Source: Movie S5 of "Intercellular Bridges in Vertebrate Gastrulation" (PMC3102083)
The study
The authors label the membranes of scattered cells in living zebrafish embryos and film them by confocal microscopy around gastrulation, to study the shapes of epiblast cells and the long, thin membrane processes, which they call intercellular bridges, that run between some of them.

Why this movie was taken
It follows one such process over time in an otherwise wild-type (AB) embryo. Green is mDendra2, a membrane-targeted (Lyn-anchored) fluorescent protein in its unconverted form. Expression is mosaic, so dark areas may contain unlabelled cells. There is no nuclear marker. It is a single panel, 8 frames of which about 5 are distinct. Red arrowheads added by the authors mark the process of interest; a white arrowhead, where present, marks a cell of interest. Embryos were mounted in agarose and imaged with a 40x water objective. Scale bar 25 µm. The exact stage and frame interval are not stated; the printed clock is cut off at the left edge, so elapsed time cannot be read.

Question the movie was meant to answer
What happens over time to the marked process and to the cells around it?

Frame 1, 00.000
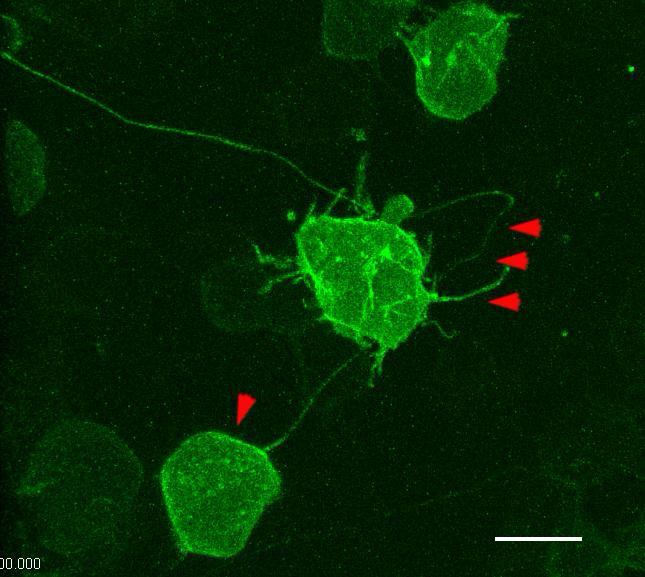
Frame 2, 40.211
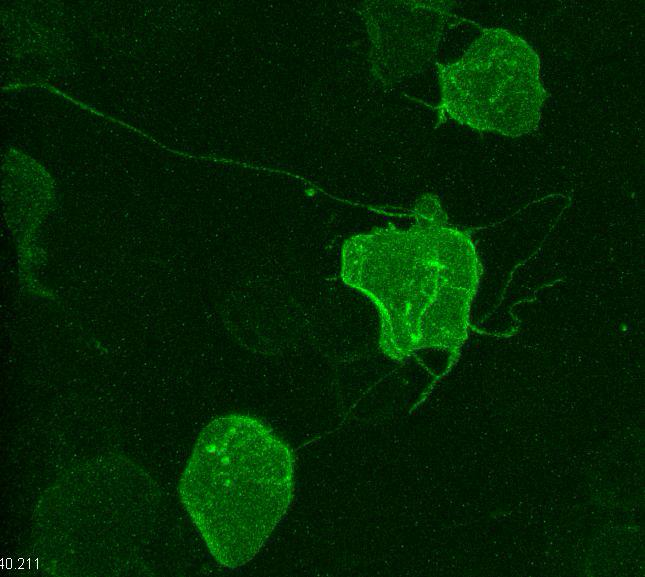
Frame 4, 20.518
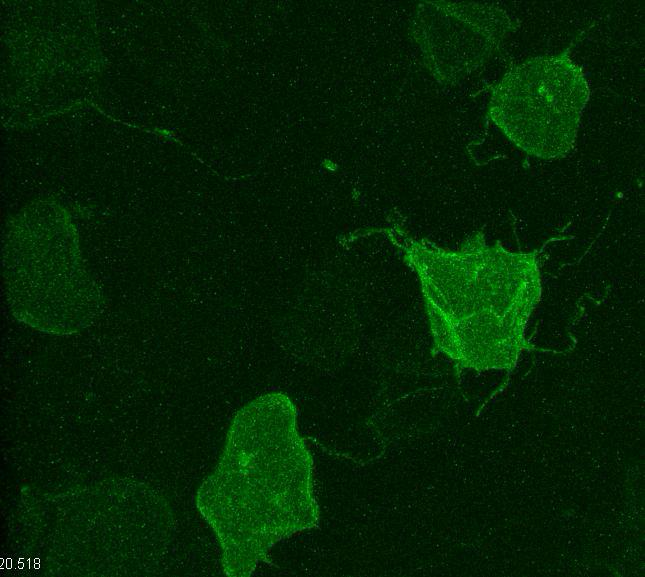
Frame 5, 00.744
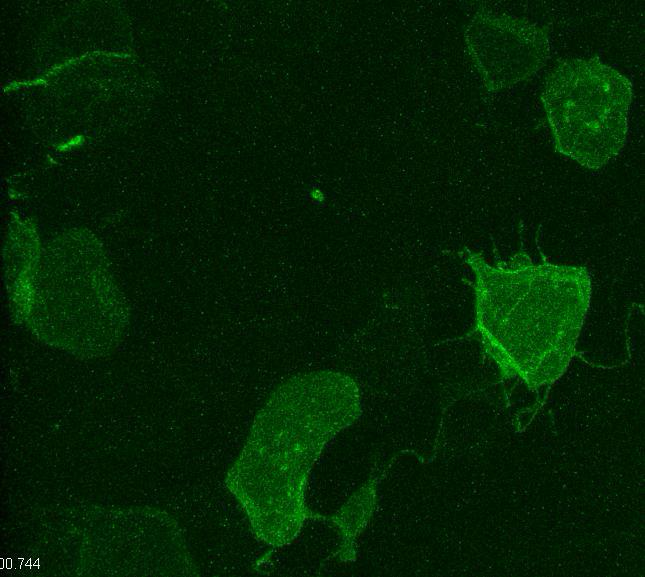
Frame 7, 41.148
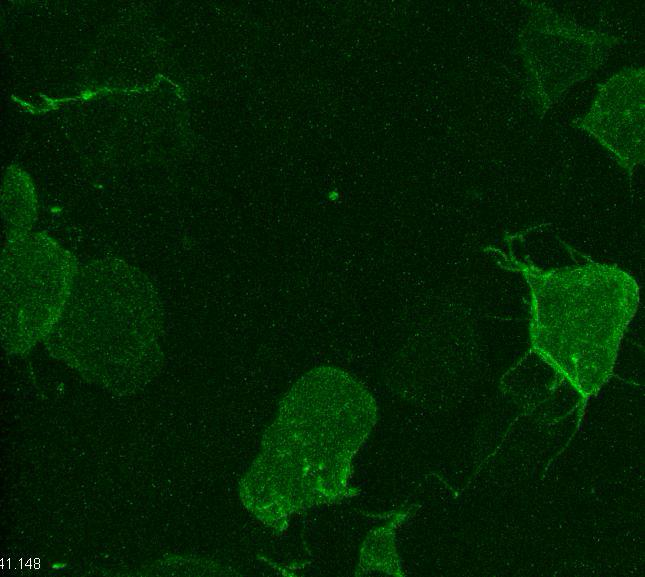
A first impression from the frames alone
Three structures meeting at one bulb are lost in the same interval. Frames: at 00.000 and 40.211 the >100 µm process runs to the bulb, its last stretch as two parallel strands, and one limb of the kinked strand starts beside the bulb or passes close to it. By 20.518 the long process is interrupted, that limb is gone and the rounded bulb is no longer recognisable, while processes rooted elsewhere (the link and the wavy process) remain. Inference: the bulb may be a shared anchoring site or membrane reservoir, or a small separate fragment on which these fibres converged. The long process and the limb might even be one fibre passing the bulb. One local event, such as pinching off, resorption or loss of a contact, would explain the joint loss better than three independent breaks. Only one interval is sampled, and a local shift in depth could imitate this.

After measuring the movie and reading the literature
Bridges break near a shrinking cell bulge
In one zebrafish embryo cell, filmed once, a very long thread, one side of a looped thread and a round bulge are all lost between the same two images, but in neither earlier image do both threads visibly join the bulge, so a single shared cause is not shown.

Limits first. This is one cell, one interval and a flat image. Contact in depth, the order of the losses and their cause cannot be tested here, and 0 of 5 other movies shows the event.

What is seen. Three of three structures are lost between the second and third distinct time points. The thread more than 100 µm long (contrast 49, then 34 grey levels) becomes a beaded 83 µm remnant ending 38-63 µm from the cell; the test that finds the intact thread finds no line in that gap. The upper limb of the loop is missing over 11-12 µm, though a short process stands at its old corner. The bulb, about 8 µm wide, is replaced by a low mound, then a small ring-like bump. Bleaching does not explain it: the cell body fades about 10%, the long thread over 40%.

The claimed meeting point is the weak part. Both threads visibly join the bulb in 0 of 2 frames. In the first, the long thread stops at a spike base 2-3 µm from the bulb, across dark background. In the second it reaches the bulb as two strands, while the loop is rooted about 7 µm away. Haze along the cell edge could hide a connection.

Some measurements go against my reading. Background turnover of protrusions is lowest in this interval (3 of 14 unmatched, against 10 of 18 and 4 of 15). The losses cluster at the bulb at strict tolerance (P=0.011), less so at looser ones (0.093 and 0.40), though this was tested afterwards and the peaks are not independent. Image sharpness is about 10% lower in frame 4, in favour of a depth effect. On the other side, three neighbouring protrusions also vanish together in both other intervals tested, and in Movie S2 a forked bridge root and a bead near a root change without bridge loss.

The source paper reports bridge fragmentation in this movie and blames a migratory cell; its arrowheads lie along the loop. No labelled cell lies in either gap, but an unlabelled one would be invisible. Figures 1-3 and S1 do not show the event. Torn bridges and blebs in zebrafish gastrulae are known. What is left as new is the shrinking bulb and second broken thread in this cell.

Inferred: two bridges failed separately while a bleb-like bulge shrank, about 58%; one shared event 15%; depth effect 15%; one fibre passing the bulb 8%. Fast z-stacks would decide.

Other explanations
1. One local event at a shared anchor or membrane store, about 15%. For: same interval, same edge; two strands on the bulb in frame 2; losses cluster at the bulb at strict tolerance. Against: threads share the bulb in 0 of 2 frames; the long process is also altered far from it.
2. Long process and limb are one fibre passing the bulb, about 8%. For: in frame 2 the lower strand continues as a bright curve across the bulb base, and haze along the edge could continue it. Against: separate flared root of the limb; gap in frame 1.
3. Depth shift or changed projection, about 15%. For: no z information; edge sharpness relative to body brightness is lowest in frame 4 (0.217, against 0.236, 0.242 and 0.248 in frames 1, 2 and 5). Against: that drop is about 10%; link and wavy process stay visible; the long process does not return in frames 5-7.
4. The paper's account, a migratory cell breaking the bridge. It could be the cause within the leading reading. No labelled cell lies in either gap (median 25.7 and 24.3, empty control 24.5, faint labelled cells 29.9 and 40.1); an unlabelled cell cannot be seen, so untested.
5. The bulb is a separate labelled fragment or overlying cell part, about 3%; needs the z-stack.
6. Display or duplication artefact, about 1%: duplicates do not account for this interval.

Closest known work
Nearest: PMC3102083 (opened in full, source): same movie, bridge fragmentation reported and blamed on a migratory cell. Left as new: only the description of a bulb shrinking and a second, longer process breaking in the same interval, in 1 cell.
PMC8034978 (passages opened): zebrafish gastrula surface layer; cytokinetic bridges in Rab25 mutants torn open by neighbouring divisions or cell extrusion. Same: tissue stress breaks bridges. Differs: mutant, surface layer, short bridges, no bulb.
PMC2994655 (passages opened): blebs, filopodia and lamellipodia in zebrafish prechordal plate cells; tethers pulled by cantilever. Same: blebs as protrusions in the gastrula. Differs: no bleb anchoring bridges.
PMC6997949 (passages opened): review of nanotubes, cytonemes and bridges in development; moving bulges described, no joint loss at a bulb in the passages read.
PMC5010735, PMC4632591 (abstract openings only): blebs alternating with actin protrusions; bleb retraction.

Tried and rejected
Path test across the limb gap: uninformative, follows neighbouring processes; straight-line profile used instead. Ring profile round the bulb: shows the limb at the bulb in frame 1 (336-339°) but is confounded by the cell edge in frame 2; replaced by row profiles. Angular matching of protrusions: tolerance-dependent. My first draft said turnover in the key interval was not higher than elsewhere; it is in fact the lowest, which weighs against ordinary turnover, and I have lowered the leading probability from 65% to 58%. My first draft gave a 4 µm gap in frame 1; the profile gives 2-3 µm. Bright dots in the long gap as bridge fragments: at least one similar dot is present in frames 1-2 and no line joins the broken end to them (contrast 2.2), so not counted, though not excluded. Frame interval: clock steps are 40.2 s plus an unknown number of whole minutes, so no rates are given.

